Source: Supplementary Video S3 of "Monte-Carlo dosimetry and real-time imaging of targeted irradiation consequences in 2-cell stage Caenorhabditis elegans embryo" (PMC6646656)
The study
The authors use a proton microbeam to irradiate the nucleus of one chosen cell (AB) in living 2-cell C. elegans embryos, film the embryos afterwards, and calculate the energy deposited in the chromatin, nucleus and whole embryo.

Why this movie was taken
It is the control, not irradiated, for the films of irradiated embryos of the same strain. Strain MG152 expresses the histone H2B fused to GFP, which marks chromatin in interphase and mitosis. Single panel, widefield fluorescence in greyscale, 63x objective, embryo in M9 medium between two thin plastic foils at about 20 °C. Filming starts at the 2-cell stage: AB is the larger, anterior cell and P1 the smaller, posterior one. The paper says that extranuclear H2B::GFP signal at the anterior part of the embryo is the polar bodies. One frame every 10 s; the printed clock (min:s) runs from 00:00 to 26:20. Scale bar 10 µm.

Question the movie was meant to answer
How do chromatin and the polar bodies look and behave over the first cell divisions in an embryo that was not irradiated?

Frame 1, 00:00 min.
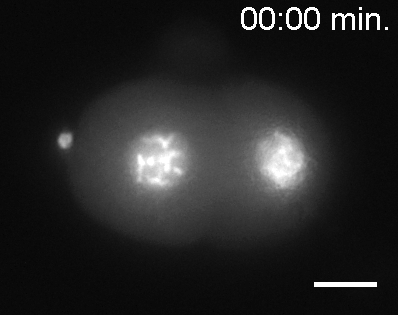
The embryo is at the 2-cell stage, and its anterior cell, AB, is already well into prophase while the posterior P1 lags behind. H2B::GFP is built into nucleosomes, so it reports how the chromatin is packed. In AB it is resolved into thick, bright, separate threads, the condensing chromosomes. They still fill a round nucleus about 9 µm wide with a fainter haze of H2B between them, so the nuclear envelope is probably still largely intact. P1's chromatin is a more even, finely mottled mass, consistent with an earlier stage, although its nucleus may also lie slightly out of focus.

This lead is expected. From other work, the PAR polarity system makes AB larger and richer in mitotic activators such as PLK-1, while a checkpoint involving CHK-1 holds P1 back longer, so AB normally divides about two minutes first.

The compact spot just outside AB's anterior end is polar-body chromatin, the set of chromosomes discarded during the egg's meiosis; only one body is clear here.

With no irradiation, the movie sets the baseline: whether chromosomes condense, align and separate cleanly, on what schedule, and what the polar bodies do. Damage to AB chromatin in irradiated embryos can be judged against this.

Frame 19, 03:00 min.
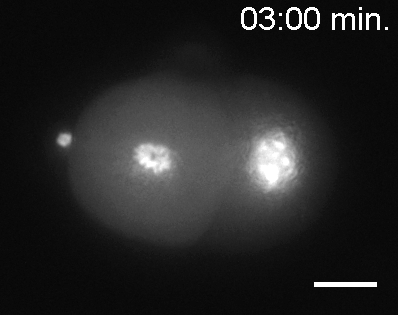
AB has broken down its nuclear envelope and gathered its chromosomes for division. Between about 00:30 and 01:00 the nuclear H2B haze vanishes, leaving crisp separate chromosomes, and AB's cytoplasm becomes brighter than P1's, as expected if unbound H2B::GFP spills out of an opened nucleus. The chromosomes, spread in an open ring at 01:00, are drawn inward over the next minute and pack more slowly into a rosette about 6 µm across by 03:00, with no chromosome visibly left behind.

Spindle microtubules, not labelled here, are probably doing this by capturing the kinetochores, which run along the whole length of worm chromosomes. The rosette with its small hollow centre looks like a late-prometaphase or metaphase plate seen nearly end-on. That would put AB's spindle close to the line of sight, compatible with its usual transverse orientation.

P1's chromatin has coarsened into bright clumps but still fills its nucleus, so it is now in prophase, supporting the expected lag. The polar body is unchanged.

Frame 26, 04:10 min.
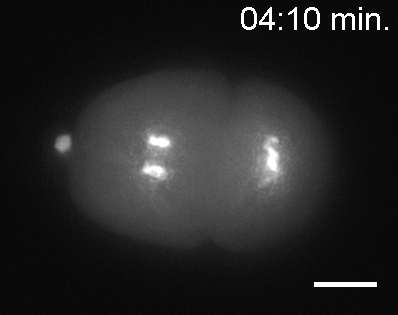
AB has entered anaphase: its sister chromatids have parted into two compact, parallel sets. The rosette tightens until 03:20, the mass broadens by 03:40, and two sets are distinct at 03:50. Their centres then move from about 3 to nearly 5 µm apart in 20 s. Separase has probably cut the cohesin, and spindle forces now pull the sets apart. No bridge or lagging chromosome is resolved between them, the clean separation expected without irradiation.

The sets part across the embryo's long axis and within view, so AB's spindle is no longer end-on as inferred at 03:00. It probably tilted, or the embryo rolled, since the cell outlines also shift.

P1 loses its nuclear H2B haze between about 03:20 and 03:50 while its cytoplasm brightens to match AB's, indicating nuclear envelope breakdown some 2.5 min after AB's. Its chromosomes now form an uneven bar across the long axis, a prometaphase plate implying a spindle along that axis, as expected for P1.

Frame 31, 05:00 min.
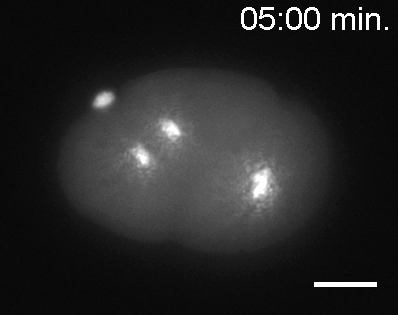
AB is in late anaphase, and its spindle skews as it carries the sister chromosome sets apart. They separate from about 4.6 to 6.4 µm, more slowly than at first, though any tilt would shorten the apparent distance. By 05:00 they look rounder and softer, either starting to decondense or leaving focus. No lagging chromatin is resolved, and AB has no clear furrow of its own yet.

The cells also swing together: the AB-P1 boundary and the polar body turn the same way by just under 30°, while the embryo outline turns by only about 1°. The polar body therefore probably rides on AB as the cells shift inside the eggshell. AB's spindle turns further, by nearly 40° and fastest around 04:20-04:40, so it also gains roughly 10° on its own cell boundary. In other work, chiral counter-rotating actomyosin flows skew AB's spindle by about 37° during division but hardly move P1's [PMC7394549]. The size and timing here fit that skew, which points ABp's end toward the posterior; the flows themselves are not labelled.

P1's chromosomes, some projecting at 04:20-04:30, gather into a compact mass, so P1 is nearing metaphase but has not separated its chromatids.

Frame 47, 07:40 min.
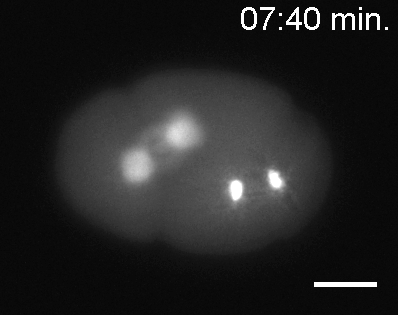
AB is finishing its division as P1 goes through anaphase. AB's two chromatin sets grow into round masses about 5 µm wide, probably as new nuclear envelopes form and import H2B and the chromosomes decondense. The growth is visible by 05:50-06:20, so it is not all blur, but repeated focus changes after 06:20 add to the later smoothness. Their centres are now about 8.5 µm apart.

A notch in AB's outline, clear from 06:50, lies on the plane midway between them, marking the furrow between ABa (anterior) and ABp. The polar body is carried into it. It creeps along AB's surface until 06:20, then moves about 6 µm inward in 40 s. At 07:00, when the focus passes near it, it is a compact, intact spot between the two AB nuclei. Once focus returns to the nuclei it is only a diffuse glow, so it lies at a different depth. Actomyosin constriction probably drags it along with AB's surface.

P1 splits its plate by 06:20, about 2.5 min after AB, preserving the lag. Its sister sets part along the long axis, rapidly to 4.7 µm by 06:50, then slowly to 6.4 µm, still compact and with no clear bridge or lagging chromosome.

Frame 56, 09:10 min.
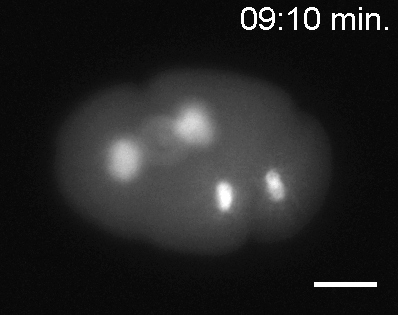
P1 is now dividing its cytoplasm, completing the step to four cells. A cleft first hinted at by 08:00 and distinct by 08:20 cuts in between P1's sister sets from the embryo's EMS-side surface, probably an actomyosin furrow positioned by the anaphase spindle. The sets move from 6.4 to about 8.2 µm apart, mostly by the future EMS set shifting anteriorly while the future P2 set stays near the posterior end. Both lengthen and lose brightness, P2's first, and P2's looks lobed by 08:40. Early telophase decondensation fits, though some focus change is possible. No bridge is resolved.

ABa and ABp carry their nuclei steadily apart, from about 8.5 to 12 µm, while their furrow notch deepens. The nuclei also enlarge slightly, consistent with continued histone import and decondensation.

The glow between them widens into a faint ring about 8 µm across. A defocused bright spot would look like this, and a compact polar body was seen between these nuclei at 07:00, so it probably lies intact in or beside the AB furrow, above or below the focal plane.

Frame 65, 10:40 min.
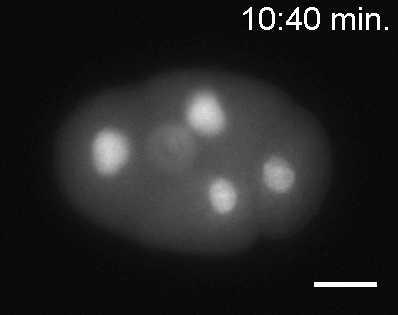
P1's daughters are rebuilding their nuclei, so four separate nuclei now mark ABa, ABp, EMS and P2 in a rhomboid arrangement. Their compact anaphase bars lose peak brightness and broaden steadily from about 2.5-3 µm to 4-5 µm. P2 passes through a lobed, mottled form around 09:40-10:10 before rounding up. This is what telophase decondensation and nuclear swelling behind a re-forming envelope should look like. The two nuclei separate only from about 8 to 9.5 µm, mainly through P2, and the cleft between them persists. No chromatin bridge or fragment is resolved.

ABa and ABp nuclei move apart from about 12 to 16 µm, faster after 10:00 at roughly 4 µm per minute, probably drawn by their centrosomes and microtubules. The notch between these cells softens, which fits sisters pressing together after furrowing.

The faint ring hardly moves while ABp's nucleus pulls clear of it, supporting an out-of-focus polar body independent of either nucleus.

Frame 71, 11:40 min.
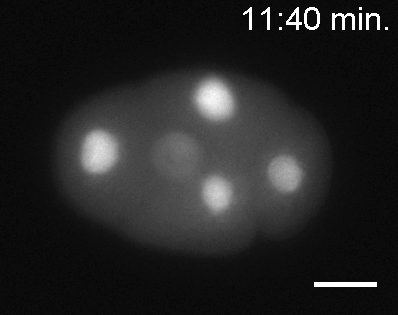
The four cells are now in early interphase. Their nuclei are still spreading apart and rounding up, and no cell has started another division. ABa's nucleus moves toward the anterior end and ABp's toward the embryo's outer margin, widening their spacing steadily from about 16 to 20 µm. Both end up close to the outer cortex, so they are being drawn toward it and not held at their cell centres. Cortical dynein pulling on astral microtubules is a possible cause.

EMS and P2 nuclei separate from about 9.5 to 11.4 µm, by roughly equal shifts in opposite directions, and swell slightly to 5-6 µm. P2's chromatin becomes more even and round, consistent with continued decondensation and histone import. ABp's nucleus also rounds and brightens, although a focus shift could contribute.

The faint ring keeps its 8 µm width but drifts nearly 2 µm toward EMS, away from ABp's nucleus. The out-of-focus polar body is therefore probably carried by the cell it lies against or within. No stray chromatin is resolved between sister nuclei.

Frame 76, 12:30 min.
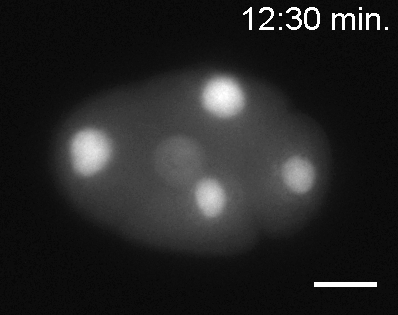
P1's daughters now separate their nuclei faster, about one division-lag behind the AB pair. The EMS-P2 spacing grows from about 11.4 to 14.6 µm, slowly until about 11:50 and then at close to 4 µm per minute, the pace the AB pair reached after 10:00. P2's nucleus contributes more, moving about 2 µm toward the posterior cortex, while EMS's shifts just over 1 µm anteriorly. Centrosomes probably lead both nuclei, pulled by dynein through astral microtubules, but neither is labelled here. Anaphase had ended minutes earlier, so this is nuclear migration, not chromosome segregation.

ABa and ABp nuclei keep moving apart, from about 20 to 23 µm. ABa's nucleus swells slightly and ABp's becomes rounder, consistent with continued import and decondensation. EMS and P2 nuclei stay smaller with little clear growth, as expected from their later exit from mitosis and smaller parent cell. The indentation where ABp meets P2 becomes clearer, probably as the cells settle into new contacts.

All four nuclei remain in interphase, with no stray chromatin resolved. The out-of-focus polar body barely drifts.

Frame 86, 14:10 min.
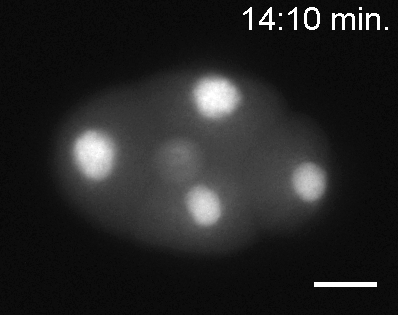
The AB daughters stop spreading their nuclei and begin drawing them back inward, while P2 and EMS finish their outward migration. ABa-ABp spacing falls from about 23 to 21.5 µm, mostly after 13:00, as both nuclei leave the cortex, so centering forces on their centrosomes have probably begun to outweigh cortical pulling. EMS-P2 spacing grows from 14.6 to about 17 µm by 13:20 and then levels off, with P2's nucleus resting near the posterior cortex and EMS's edging toward its outer surface.

ABa and ABp nuclei enlarge slightly and brighten against a dimmer cytoplasm, which fits continued H2B import. Their chromatin, especially ABp's, turns finely mottled by 13:50-14:10. This may be the first condensation toward the next prophase, but no threads are resolved.

The polar-body glow contracts and gains a brighter core, so it is probably nearing the focal plane; the same focus change could sharpen the AB chromatin. No nucleus has entered clear mitosis.

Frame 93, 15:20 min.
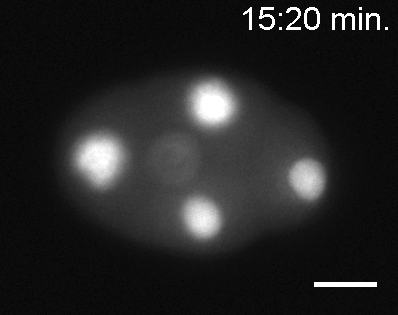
The AB daughters keep drawing their nuclei inward, each by just over 1 µm, so their spacing falls from about 21.5 to 20 µm and centering probably still dominates. Their nuclei look larger and brighter than those of P1's daughters, consistent with more imported H2B and an AB lead toward the next mitosis. ABa's chromatin looks lumpy at 14:30-15:00, possibly early condensation, but no separate chromosomes appear.

A focus shift around 15:10 blurs that texture and widens the polar-body glow to over 8 µm, so the smoother AB nuclei at 15:20 are not evidence of decondensation, and the polar body's earlier approach to focus has reversed.

EMS moves its nucleus nearly 2 µm toward its outer surface while P2's barely moves, so their separation changes little. Both nuclei swell slightly and stay smooth, as expected in interphase. The indentations around P2 soften, probably as it presses more closely against ABp and EMS.

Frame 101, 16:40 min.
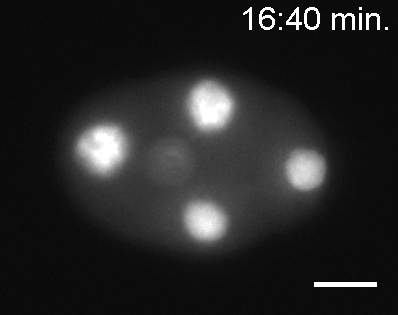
ABa and ABp have probably entered prophase: their chromatin is condensing, while EMS and P2 remain in interphase. Clumps and darker gaps appear in ABp from about 15:50 and are distinct by 16:10, then in ABa by 16:30. The nuclei keep their rounded outlines and internal haze, and the cytoplasm does not brighten, so the envelopes are probably still intact. The polar-body ring shrinks to about 7.4 µm, so a focus shift helps reveal the texture and may exaggerate ABp's lead. Even so, P2's nucleus is sharp-edged yet nearly smooth, which supports a real AB lead. Condensin is probably compacting the replicated chromosomes.

The AB nuclei continue to approach each other, from about 20 to 18.4 µm, mainly because ABa's moves toward ABp's side. P2's nucleus shifts about 1.5 µm along the posterior cortex without leaving it. P2's and EMS's nuclei become rounder and EMS's swells slightly, consistent with continued interphase growth. No stray chromatin is resolved.

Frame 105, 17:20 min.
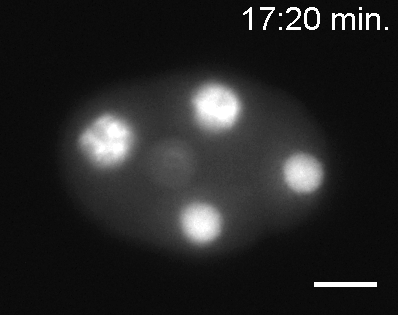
ABa and ABp advance through prophase, compacting their chromatin into coarser masses with clearer gaps, while EMS and P2 stay in interphase. ABa changes most: thick lumps and dark gaps stand out by 17:10-17:20, making it at least as far condensed as ABp, so ABp's apparent lead at 16:40 was probably mostly focus. The polar-body glow stays close to 7.5 µm wide, suggesting that focus barely changed and the condensation is real. Both nuclei remain round without cytoplasmic brightening, so their envelopes are probably still closed.

The AB nuclei stop approaching each other, holding about 18.3 µm apart. Instead all four nuclei circulate in one direction: ABa's shifts about 1.5 µm toward ABp's side, ABp's 1 µm posteriorly, P2's and EMS's under 1 µm toward EMS's side and the anterior. The embryo outline hardly turns and the shifts are uneven, so cell shifting or separate nuclear positioning inside the shell is likelier than rigid rolling. EMS's nucleus rounds up, and both P1 daughters stay smooth, consistent with the AB lead.

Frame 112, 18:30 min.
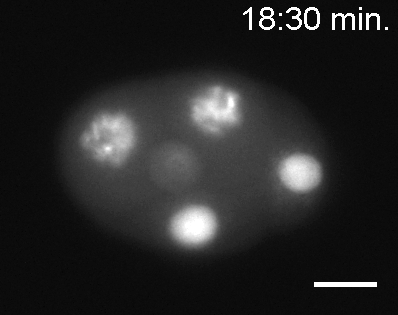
ABa and ABp finish prophase and probably break down their nuclear envelopes almost together, entering prometaphase. Their chromatin stays in coarse, hazy masses until about 18:00. The H2B haze then fades quickly, leaving bright threads in ABp by 18:20 and a sparser tangle in ABa by 18:30, while the surrounding cytoplasm brightens as unbound H2B::GFP spills out. The polar-body glow widens only slightly, so a focus shift alone is unlikely to explain this.

Breakdown comes about 17.5 min after AB's own, a reasonable cell-cycle length for these sisters at 20 °C. The chromosomes still occupy nearly the former nuclear area, about 8 µm wide, so spindle microtubules have not yet gathered them into plates.

EMS's nucleus swells from about 6.5 to 7.5 µm along its longer axis and shifts just over 1 µm anteriorly. P2's grows little. Both become slightly oval but remain smooth, with no resolved chromosomes, so the AB lead persists. The earlier circulation of nuclei has largely stopped in the AB pair.

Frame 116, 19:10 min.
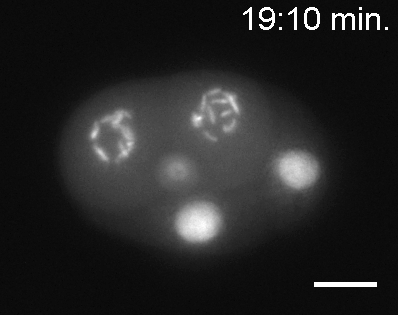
ABa and ABp are now in prometaphase with their chromosomes individually resolved, but neither cell has built a plate. The remaining nuclear haze clears by 18:40 to reveal short H2B rods, mostly about 2-3 µm long. The polar-body glow shrinks to about 6 µm at the same moment, so a focus shift exaggerates this sharpening. The AB cytoplasm now looks brighter than that of P2 and EMS, which independently supports envelope breakdown.

ABa's chromosomes leave an open centre and form a ring about 7 by 8.4 µm, much like AB's at 01:00. An outlying spot on its anterior side is drawn into the ring by 19:00, probably by spindle microtubules. ABp's rods remain scattered across its interior and rearrange only slightly; the bright clump facing ABa is probably overlapping chromosomes.

P2 and EMS keep rounded nuclei without resolved chromosomes. Their faint mottling could be early condensation or just sharper focus, so the AB lead persists.

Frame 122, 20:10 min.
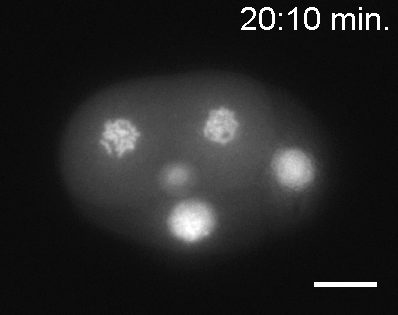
ABa and ABp congress their chromosomes into compact plates almost in step. In ABp, the scattered rods draw together fastest between 19:20 and 19:40, when the last outlying rod on its EMS-facing side joins the mass, and the rosette then shrinks slowly to about 6 µm. ABa's ring contracts to about 6.5 µm and its open centre fills by 20:10, repeating AB's ring-to-rosette sequence. Spindle microtubules are probably gathering the kinetochores; no chromosome is left behind and no sister sets have parted, so this is late prometaphase or early metaphase.

Both plates appear nearly face-on, placing the spindles near the line of sight. With EMS and ABp on opposite sides of the embryo, that line is roughly left-right, the direction in which ABa and ABp normally divide. ABp's chromosomes also shift about 2.5 µm inward, probably as its spindle centres, while ABa's move less than 1 µm.

EMS and P2 stay rounded with intact-looking nuclei. Their mottling becomes slightly coarser, possibly early prophase, although the polar-body glow tightens too, so focus may contribute.

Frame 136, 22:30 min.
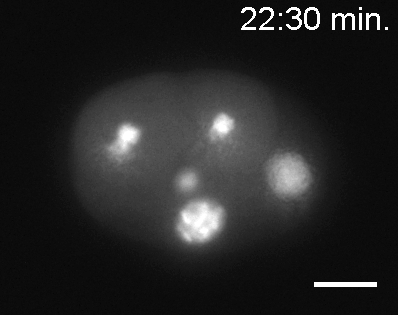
ABa and ABp appear to have entered anaphase, ABa slightly ahead. Both rosettes compact and brighten, ABa's from about 6.5 to 4 µm by 21:40 with ABp's just behind. A blurred second mass then emerges from ABa's at 22:10 and lies about 3 µm from the sharp one at 22:30, while ABp's shows only a faint extension. These are probably sister sets separating in depth, one in focus and one not, which supports the near end-on spindles inferred at 20:10. True onset may therefore be somewhat earlier, and lagging chromatin cannot be excluded.

Both blurred sets emerge toward the anterior and EMS side, so the spindles tilt alike. In other work, such a shared skew of the ABa and ABp divisions establishes left-right asymmetry. ABa's anterior margin retracts nearly 2 µm and a notch opens between ABa and ABp, possibly through mitotic rounding.

EMS condenses its chromatin into thick clumps within a still-round nucleus. The polar-body glow changes little after 21:20, so this is real prophase. P2 remains finely mottled, lagging EMS.

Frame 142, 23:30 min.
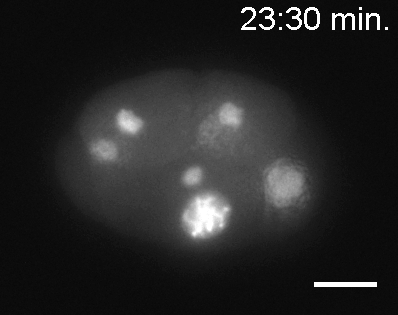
ABa and ABp carry their sister chromosome sets through anaphase, confirming the onset inferred at 22:30. In ABa, the blurred second set resolves into a compact mass, and the sets move from about 3 to nearly 6 µm apart, faster before 23:00. No bridge is resolved. ABp's second set stays a broad haze about 4 µm from its sharp partner, so its spindle probably lies closer to the line of sight. Both sharp sets dim late in the interval, possibly from early decondensation, although focus also shifts.

A faint lobe bulges at the anterior end on the EMS side, with a notch where it meets ABa's brighter region. This is probably ABa's out-of-focus half pushed out along the skewed spindle, but a cleavage furrow is not certain. The ABa-ABp notch deepens slightly.

EMS condenses its chromatin into distinct threads within a hazy, round nucleus, so it is in late prophase. The polar body sharpens too, so focus contributes. P2 still shows no separate chromosomes.

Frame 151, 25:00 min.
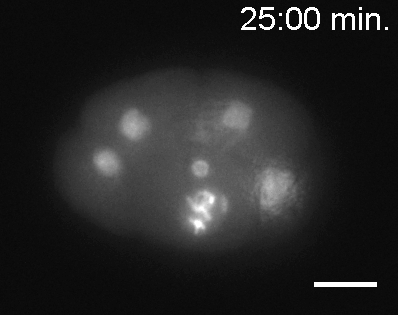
EMS has probably broken down its nuclear envelope and entered prometaphase. Its chromatin thickens into ribbons around widening gaps until 24:40, then the round H2B haze disappears by 25:00, leaving irregular chromosome clusters, not yet a plate. EMS's cytoplasm, until then darker than ABa's, brightens until their boundary fades, as expected if unbound H2B::GFP spills out. Breakdown comes about 6.5 min after the AB daughters' and roughly 21 min after P1's, a longer cycle than AB's 17.5 min.

ABa is in telophase and cleaving. Its sister sets move from about 5.6 to 7 µm apart and become rounder and softer, probably as envelopes re-form. The anterior notch lies on the plane midway between them, so it is now best read as the cleavage furrow. ABp's sharp set likewise broadens and dims, while its partner fades out of focus.

The polar body sharpens and lies about 3 µm inside the edge of EMS where it meets ABa and ABp, a boundary visible from about 23:50 to 24:40. EMS has probably taken it in, although without a membrane marker it could lie over or under the cell. It stays compact and unfragmented. P2's nucleus shifts nearly 2 µm anteriorly without resolved chromosomes, still lagging EMS.

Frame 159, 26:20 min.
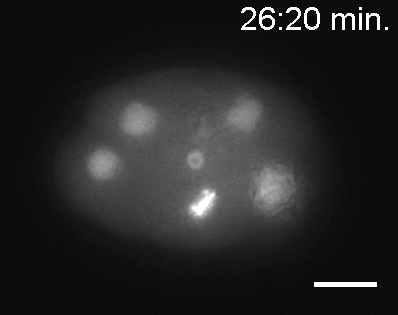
EMS builds its metaphase plate. Its chromosome clusters draw into a curved file by 25:30, short rods merge by 25:50, and a compact bar about 6 µm long stands by 26:10, probably gathered by spindle microtubules. The last stray arm joins and none is left behind. Seen edge-on, the plate puts EMS's spindle near the image plane, oblique to the embryo's long axis; in other work, signals from P2 turn it onto that axis [PMC11030239]. The bar is slightly broader at 26:20, but no split is resolved, so anaphase is not shown.

ABa's daughter nuclei move from about 7 to 8.5 µm apart and swell to about 5 µm; ABp's visible nucleus also swells, consistent with envelope re-formation and histone import. The ABa-ABp notch smooths, probably as mitotic rounding ends.

P2's nucleus grows rounder and more mottled, possibly early prophase. The polar body moves about 1.5 µm away from EMS's chromosomes and ends as a sharp ring about 2.5 µm wide with a dark centre. Its H2B has not visibly dispersed or fragmented, although slight defocus could add to the ring. The control thus ends with staggered divisions and no resolved bridges or fragments, though ABp's out-of-focus half limits that.

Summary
H2B::GFP sits in nucleosomes and so reports chromatin packing. It also spills into the cytoplasm when a nucleus opens and is imported again afterwards. Each cell condenses its chromosomes, opens its nucleus, gathers a plate, separates sister sets and rebuilds two nuclei. AB starts in prophase and opens its nucleus by about 01:00. It enters anaphase near 03:50, skews its spindle by nearly 40° within the next minute or so, and forms ABa and ABp, with a furrow clear by 06:50. P1 opens its nucleus around 03:20-03:50, separates its sisters by 06:20 and forms EMS and P2, with a cleft by 08:20.

The four nuclei spread apart in interphase, then the AB daughters draw theirs inward after 13:00. ABa and ABp condense chromatin from about 16:00, open their nuclei near 18:30 and apparently enter anaphase around 22:10-22:30. EMS follows, opening its nucleus near 25:00 and holding a plate at 26:20, while P2 is at most in early prophase. Polarity-dependent differences in cell-cycle regulators probably create this order; none is labelled here.

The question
The movie answers it partly: well for chromatin, less well for the polar bodies. Without irradiation, chromosomes condense into discrete rods (19:10), congress completely (03:00, 20:10, 26:10), separate into compact sets (AB 03:50-04:10; P1 06:20-09:10) and decondense into rounded nuclei (10:40-15:20). No bridge, lagging chromosome or fragment is resolved. Between AB's and P1's sister sets the extra signal is at most about 7% of the sets' brightness, whereas the paper's irradiated AB keeps a bright bridge. Single-plane widefield could still miss small ones, and ABp's second sister set stays out of focus.

One polar body is clear at AB's anterior end (00:00). It is carried into AB's furrow, where it is compact between the AB nuclei at 07:00, and is probably the defocused glow seen afterwards. By 24:40-26:20 it is a compact ring inside EMS's outline. It never visibly divides or fragments. A second body is not identified, and one embryo cannot show normal variation.

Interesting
1. The polar body leaves the anterior tip during AB cytokinesis, enters the furrow and later lies about 3 µm inside EMS's edge. Cortical flow may carry it, followed by engulfment; in other work AB blastomeres normally engulf the second polar body, about 5 min after the 4-cell stage [PMC11581207]. If EMS holds it here, that differs from the usual engulfing cell. In the paper's irradiated embryo of this strain the polar body also slides to AB's furrow. I am fairly sure of the displacement, less of its continuous identity, and unsure of engulfment. Confocal stacks with membrane and phagosome markers would test this.

2. The AB daughters' nuclei spread to about 23 µm apart, then return to about 18 µm before mitosis. EMS and P2 spread later at a similar peak pace, about 4 µm per minute, but do not return before EMS condenses. Cortical pulling may give way to centrosome centering. The movement is clear, the mechanism a guess. Imaging tubulin and centrosomes, with partial GPR-1/2 or dynein depletion, would test it.

3. The lag between sister lineages widens, from about 2.5 min between AB and P1 nuclear opening to about 6.5 min between the AB daughters and EMS, with P2 later still. The paper's other control, marked with GFP::PCN-1, shows the same widening but less of it, from about 2 to about 4 min, with P2 about 8 min after ABa. Inherited regulators could compound the delay. I am confident of the direction, not of the usual size. Replication and PLK-1 reporters, with CHK-1 depletion, across many embryos would test the cause.

